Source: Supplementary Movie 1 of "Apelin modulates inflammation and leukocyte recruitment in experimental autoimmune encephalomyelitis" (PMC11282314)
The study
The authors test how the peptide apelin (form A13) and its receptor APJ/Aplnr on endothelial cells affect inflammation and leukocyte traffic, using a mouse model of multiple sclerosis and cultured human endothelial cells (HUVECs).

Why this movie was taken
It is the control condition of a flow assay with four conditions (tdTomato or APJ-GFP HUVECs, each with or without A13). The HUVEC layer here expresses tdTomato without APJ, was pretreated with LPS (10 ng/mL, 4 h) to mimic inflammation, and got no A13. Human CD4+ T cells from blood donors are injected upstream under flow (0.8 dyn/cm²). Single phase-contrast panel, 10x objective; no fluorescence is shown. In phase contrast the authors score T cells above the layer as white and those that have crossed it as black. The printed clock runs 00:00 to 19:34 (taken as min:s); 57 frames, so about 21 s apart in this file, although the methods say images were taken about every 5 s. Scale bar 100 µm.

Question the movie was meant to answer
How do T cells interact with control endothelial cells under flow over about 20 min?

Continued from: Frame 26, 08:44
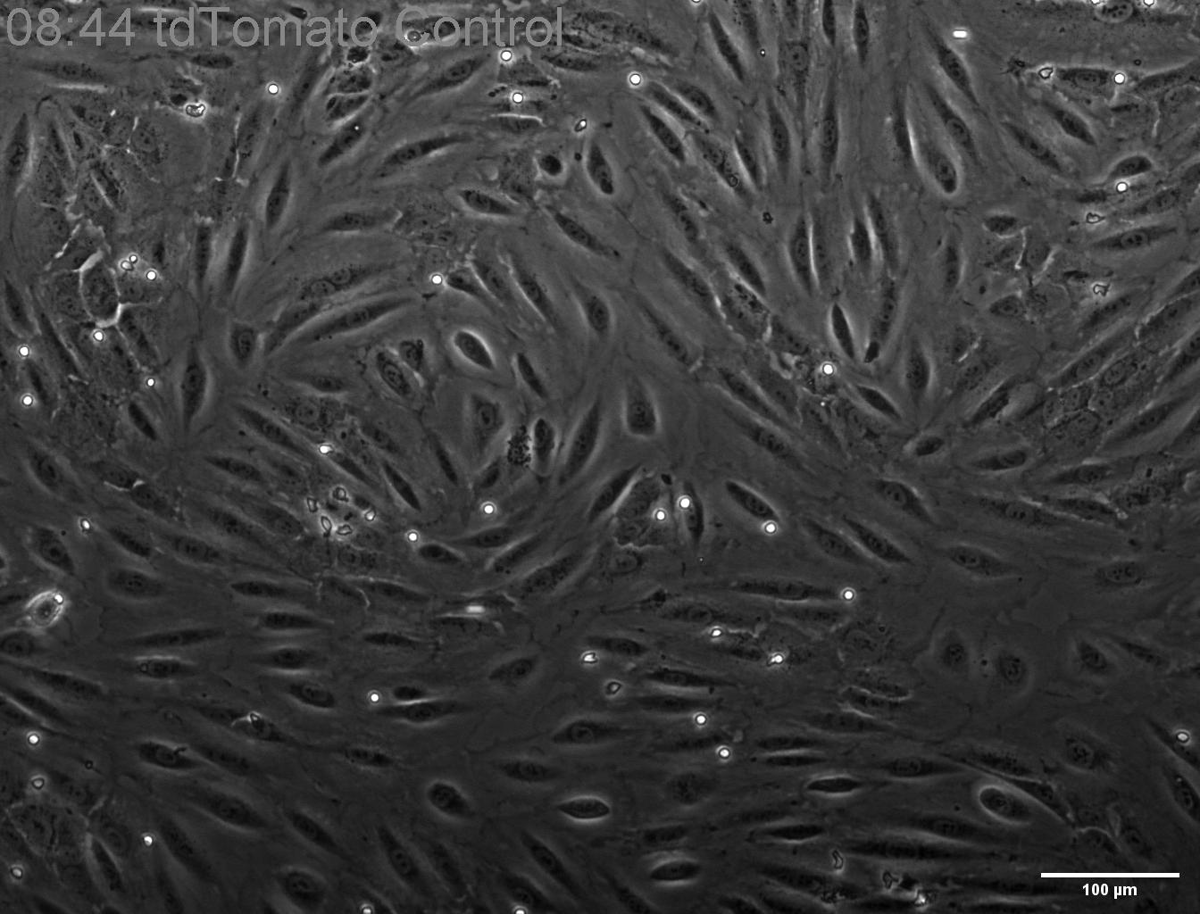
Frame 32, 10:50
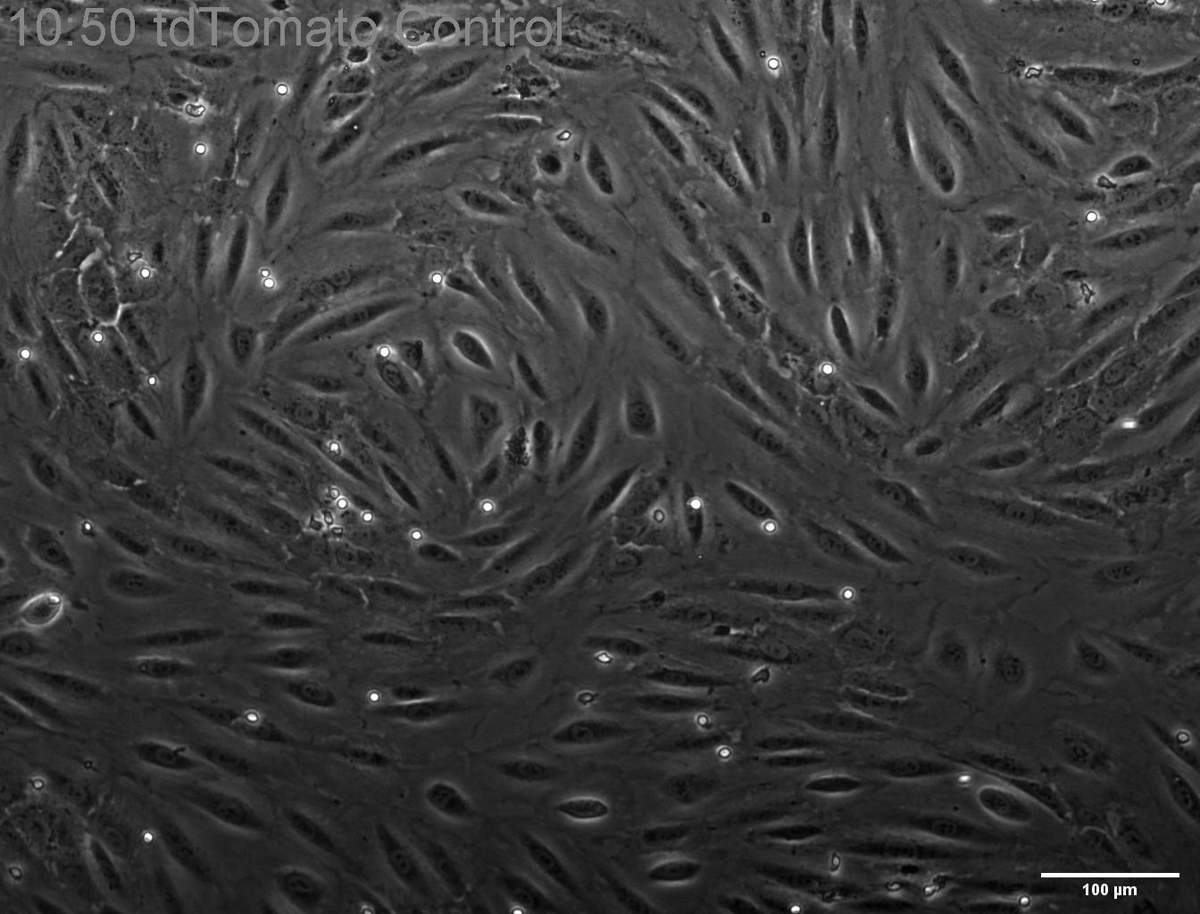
The inflamed endothelium has settled into turnover: a stable core of T cells stays while others roll, spread or cross. The earliest arrested T cell, in the lower centre, is white at 08:44, half white at 09:05 and a compact black body from 09:26, without leaving its site. It probably crossed about 6.6 minutes after stopping. The first crosser at the upper right-centre stays black and moves about 15 µm along an endothelial cell, which debris would not do.

About a dozen round cells stay within roughly 3 µm for the full two minutes, as durable integrin arrest would allow, while the crisp total remains near thirty. At the upper left, one new T cell probably slides about 45, 9, then 7 µm per 21 s, braking gradually. A likely match rolls about 90 µm past an arrested neighbour, so adherent cells are not reliable traps. Spread cells at the upper right and lower centre lie about 10 to 20 µm farther upstream.

The granular endothelial cell near the centre has darkened, and a second, under an arrested T cell near the top, is turning granular. The blebbing cell is a smoother oval, its T cell still attached, so blebbing has subsided without visible division.

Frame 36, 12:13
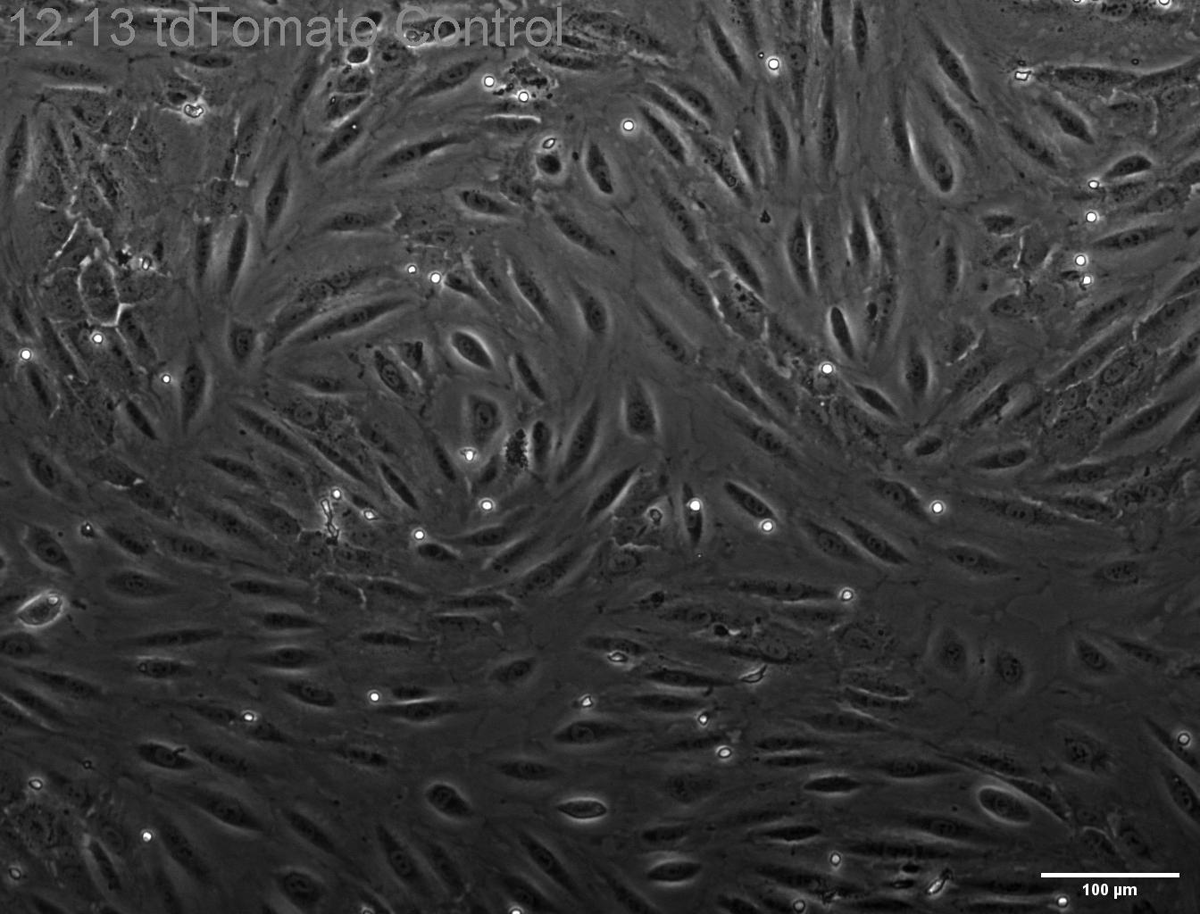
Crossing continues while other T cells still let go. Beside the bright endothelial border at the left, a spread T cell turns from partly dark to a compact black body between 11:11 and 11:32. Near the bottom edge a second T cell darkens in place over the same period and is black by 11:53. Both have probably passed beneath the layer.

Arrest remains reversible even after a T cell has begun changing shape. One irregular T cell just above the left-of-centre cluster holds until 11:32, then probably slides about 53 and 44 µm downstream while keeping a tapered outline. Shear may have broken weakening integrin bonds before it was firmly spread, although a newcomer could mimic this.

Braking continues elsewhere. A small T cell left of the upper centre moves about 40, 45, 20, then 1 µm per 21 s, stopping some 18 µm upstream of an arrested neighbour. Because they do not touch, direct capture is unlikely, and local endothelial ligands could explain the stop.

About sixteen T cells hold their sites and crisp cells stay near thirty. In the left-of-centre cluster, spread T cells lengthen into thin outlines, consistent with actin-driven polarisation, and dark granules begin to appear in the endothelial cell beside them.

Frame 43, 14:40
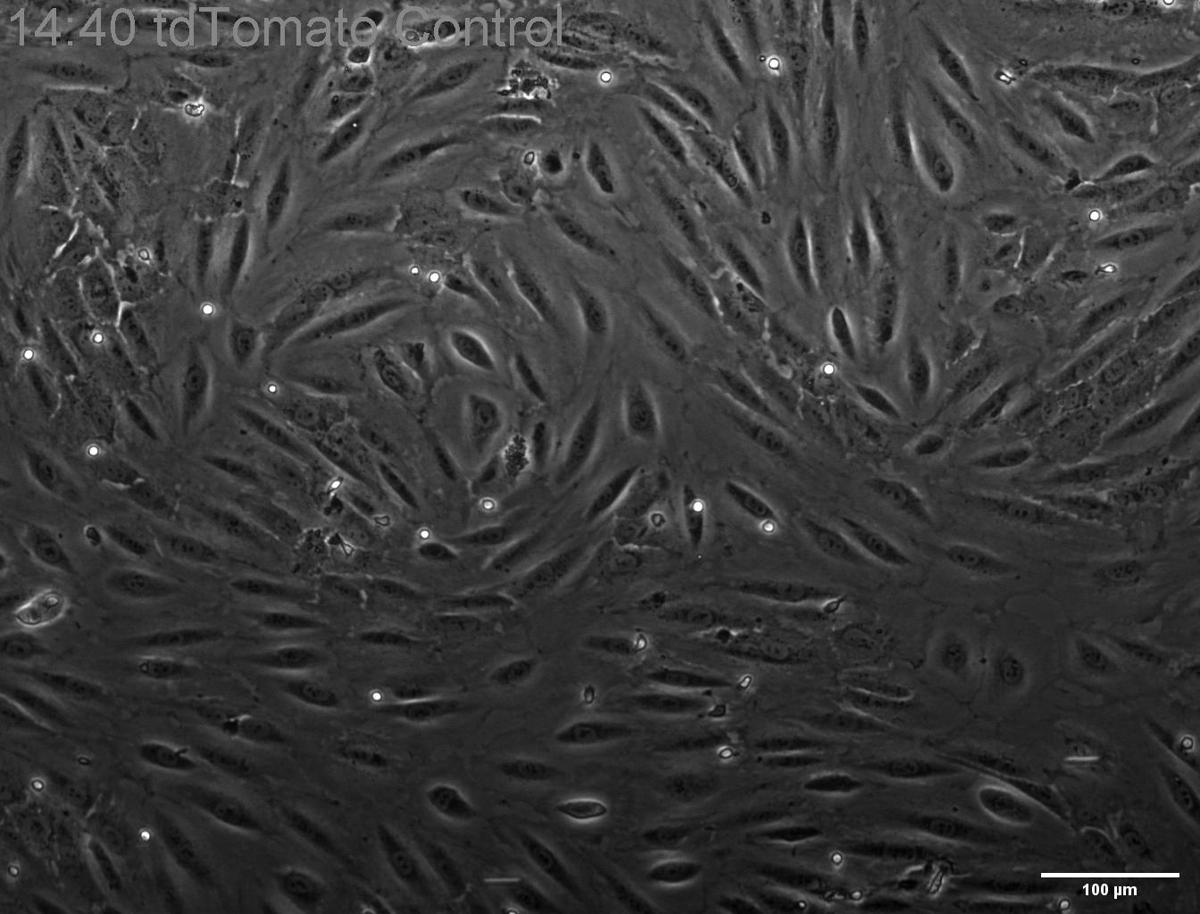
The balance on the inflamed endothelium is tipping from round, arrested T cells towards crossed ones. In the lower centre, a T cell that had been round for over eight minutes is half black at 12:34 and black from 12:55. At the lower left another is half black at 12:55 and black by 13:16, beside a bright endothelial edge. At the upper right a spread T cell darkens from one side from 12:34 and becomes a black body lodged between endothelial cells. Crisp cells fall to about twenty-five, although streaks and new arrivals show that supply continues, so crossing and spreading probably account for much of the loss.

Right of the lower centre, a round white cell becomes a dim, tailed body about 13 µm upstream, as actin-driven crawling would produce.

Capture also still works. At the left, one T cell moves about 50, 12, then 11 µm per 21 s and holds for 84 s with no neighbour touching it. A round cell left of centre departs after holding until 13:58, so even long adhesion stays reversible.

The endothelial cell beside the left-of-centre cluster is now densely granular. The formerly blebbing cell, its T cell still attached, is starting to narrow at its waist.

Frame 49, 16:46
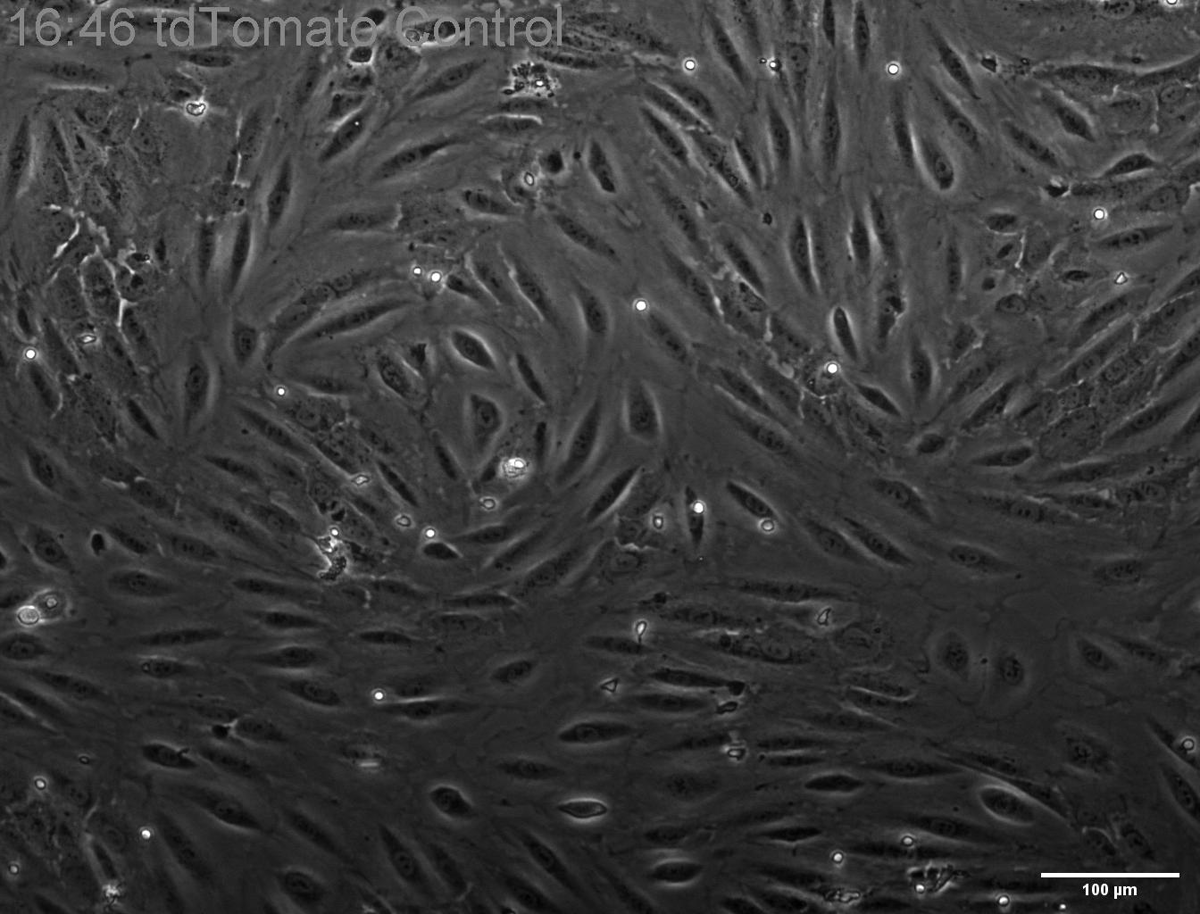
The endothelium itself is becoming less stable at isolated spots while T cells keep crossing. Left of centre and near the centre, two dark, granular endothelial cells collapse by 15:43 into bright, bubbly remnants, probably dying. A T cell touches the central one at 15:01 and is gone at 15:22, but it was already granular, so this contact did not begin its decline. The left-of-centre cell pulls back and leaves a smooth area beside it, which could be a thin neighbour or a brief gap. The cell that blebbed at the start has constricted into a round, refractile lobe and a flatter part carrying its T cell; unequal division or loss of a large fragment could explain this.

At the upper right a spread T cell turns black between 14:40 and 15:22, and one right of the lower centre by 15:43. Both stay black. At the upper centre-right, an arrested T cell is touched by a newcomer at 15:43, loses it by 16:25, and is half black at 16:46, apparently entering the layer.

Rolling persists. One likely track runs about 315 µm rightward, in steps of roughly 97, 4, 77, 32, 49 and 56 µm per 21 s, consistent with bonds forming and failing without firm arrest. Crisp cells fall to about twenty.

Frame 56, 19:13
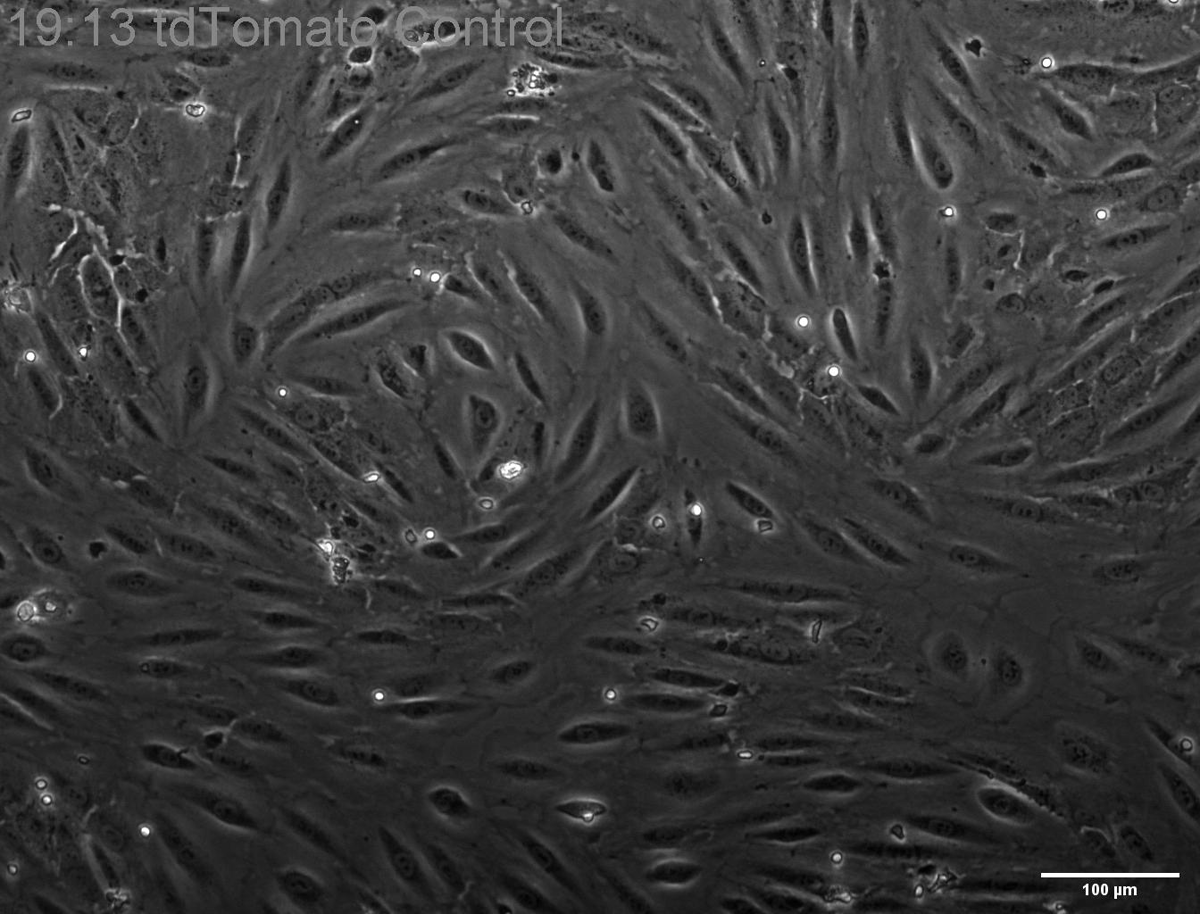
T cells are still entering the layer, and those already dark are moving about. At the upper right, one turns from white to black between 16:46 and 17:49 through half-white stages, and the T cell that was half black at the upper centre-right is fully black by about 17:28. The first crosser, at the upper right-centre, shifts roughly 25 µm along an endothelial cell, and two other dark bodies at the upper right move about 15 to 20 µm. Such speeds, near 0.1 to 0.2 µm/s, fit lymphocytes crawling beneath the endothelium and not debris.

Above the layer, capture continues. What is probably the earlier long-distance roller moves another 80 µm, then only about 3 to 14 µm per 21 s beside ruffled endothelial borders, so adhesion brakes it without firm arrest. Another new T cell at the upper right holds for 42 s.

In the lower centre, a dim, spread T cell seems to round up and whiten in place, again warning that dimming alone is not crossing. Crisp cells remain near eighteen.

At the left edge a spindle-shaped endothelial cell abruptly rounds into a bubbly mass between 18:52 and 19:13, another probable death.

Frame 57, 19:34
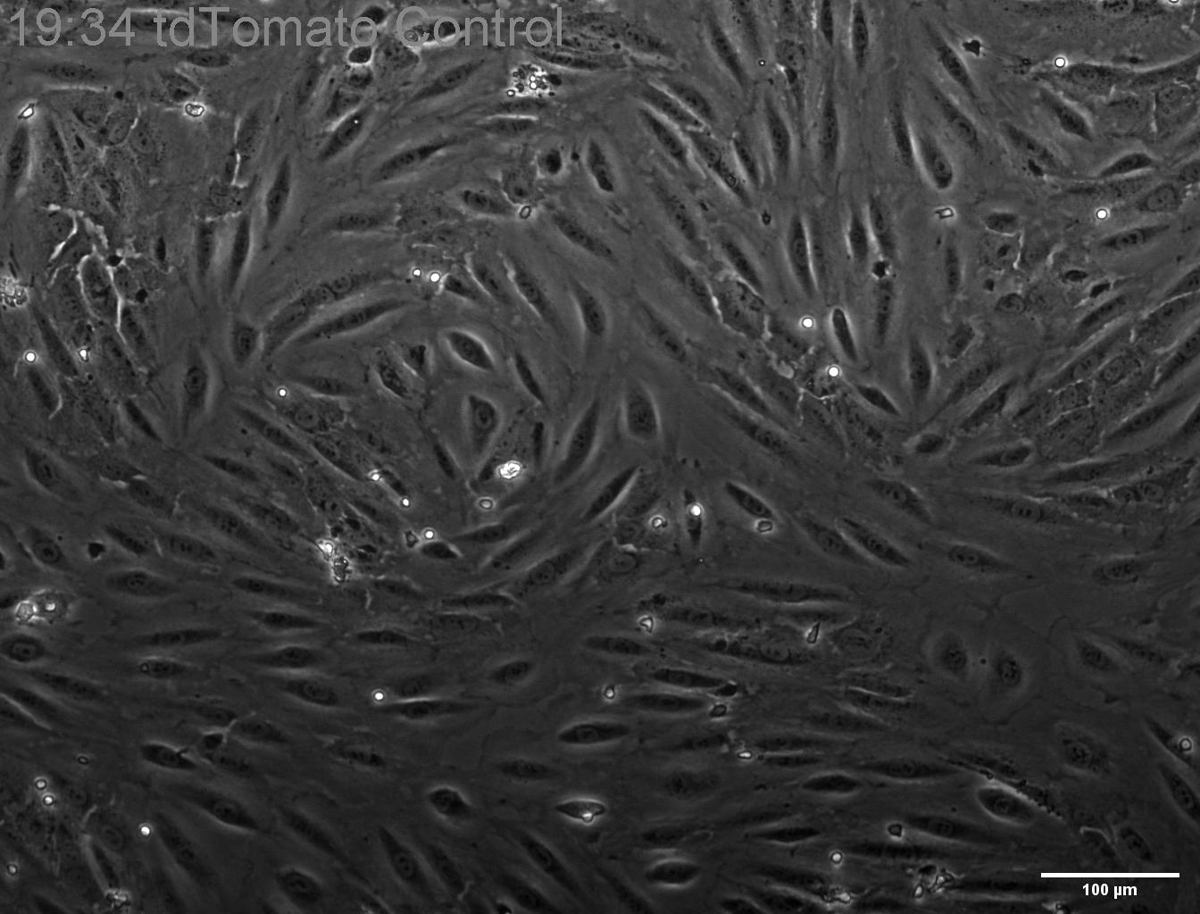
At the end of the run, the inflamed endothelium is still capturing T cells while converting arrested ones into spread cells. At the upper right, a white T cell becomes a dim, angular outline within 21 s without leaving its site, and one in the lower centre loses its even roundness. Integrin-triggered actin flattening fits both, and neither shows passage beneath the layer. A round T cell at the top right shifts about 10 µm rightward, near 0.5 µm/s, as slow rolling would do. Left of centre, a new round T cell stops about 25 µm downstream of an elongated one, which becomes more compact, so shape remains reversible.

The dark bodies keep their places and stay dark, as cells beneath the layer would. Crisp cells remain near eighteen and most of the endothelium is intact, apart from a few collapsed cells. In this control, capture, rolling, spreading and probable upstream crawling are well supported. Crossing is also well supported: at least a dozen T cells changed from white to lasting black bodies, several through a half-white stage and several crawling afterwards, although depth was not imaged directly.

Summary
Inflamed endothelium recruits T cells by braking them with short-lived bonds, holding them through activated integrins, then supporting spreading, crawling and crossing. LPS probably prepared this layer through NF-κB-driven adhesion molecules, though none is visible here.

The layer was almost confluent and without identifiable T cells until about 02:05. By 02:26 over a dozen were touching or passing. From 02:47 some held their sites, and by 04:53 about seventeen stayed put per interval. Round T cells reached a plateau of roughly thirty to thirty-five from about 06:00.

Rolling, release and new capture continued throughout. Some arrested T cells flattened from 03:50, and from about 07:20 spread cells moved upstream, probably by crawling. From 08:02 T cells began turning from white to compact black bodies, often through a half-white stage. Two did so by 08:44 and about fourteen by 17:49; they stayed black, and several then moved 15 to 55 µm. Between 12:13 and 16:46 round cells fell from about thirty to twenty as more spread and crossed. Five endothelial cells blebbed, or turned granular and collapsed.

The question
The movie largely answers it. Control, LPS-treated endothelium captures T cells within about three minutes of the clock start, and they roll, arrest, spread, crawl, detach or cross. First contact is clear at 02:26, accumulation at 03:29 and 05:14, and mixed round, spread and black cells at 10:50. Three T cells followed from their stopping sites darkened about 4, 6.6 and 8.7 minutes after they were first seen there.

Several crossings are followed at one site from white through half white to black, the criterion also used for T cells on other HUVEC layers (PMC6527389). Depth and junctions are not imaged, and cells that only dimmed often brightened again, so dimming alone is not crossing. Frames 21 s apart make rolling tracks uncertain. Alone, this control cannot show any effect of APJ or apelin.

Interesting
Spread T cells move upstream while round ones slide downstream (07:20 to 10:50). CD4+ T cells elsewhere crawl upstream on HUVECs through LFA-1 and ICAM-1, and upstream crawlers cross faster (PMC6527389). I am fairly confident of the movement here, less of the mechanism. Test: track labelled T cells every 5 s while blocking LFA-1 or VLA-4, and compare time to crossing.

Isolated endothelial cells turn granular, then bright and bubbly. The one near the centre is granular by 06:17, before any T cell touches it, and collapses at 15:43. Two others, near the top and left of centre, have T cells on or beside them. The cell that blebs from 01:02, before T cells arrive, probably carries one from 03:29. Apoptosis is likely but unproven, and LPS, shear or T cells could contribute. Test: image annexin V and a caspase-3/7 reporter with and without T cells and LPS.

A site in the upper left-centre holds a round T cell, within about 3 µm, in every frame from 03:29 to 19:34. It is probably one T cell that never spreads while others cross, although instant replacement cannot be excluded. Test: label T cells individually and compare their integrin activation, then stain such sites for VCAM-1, ICAM-1 and chemokines.

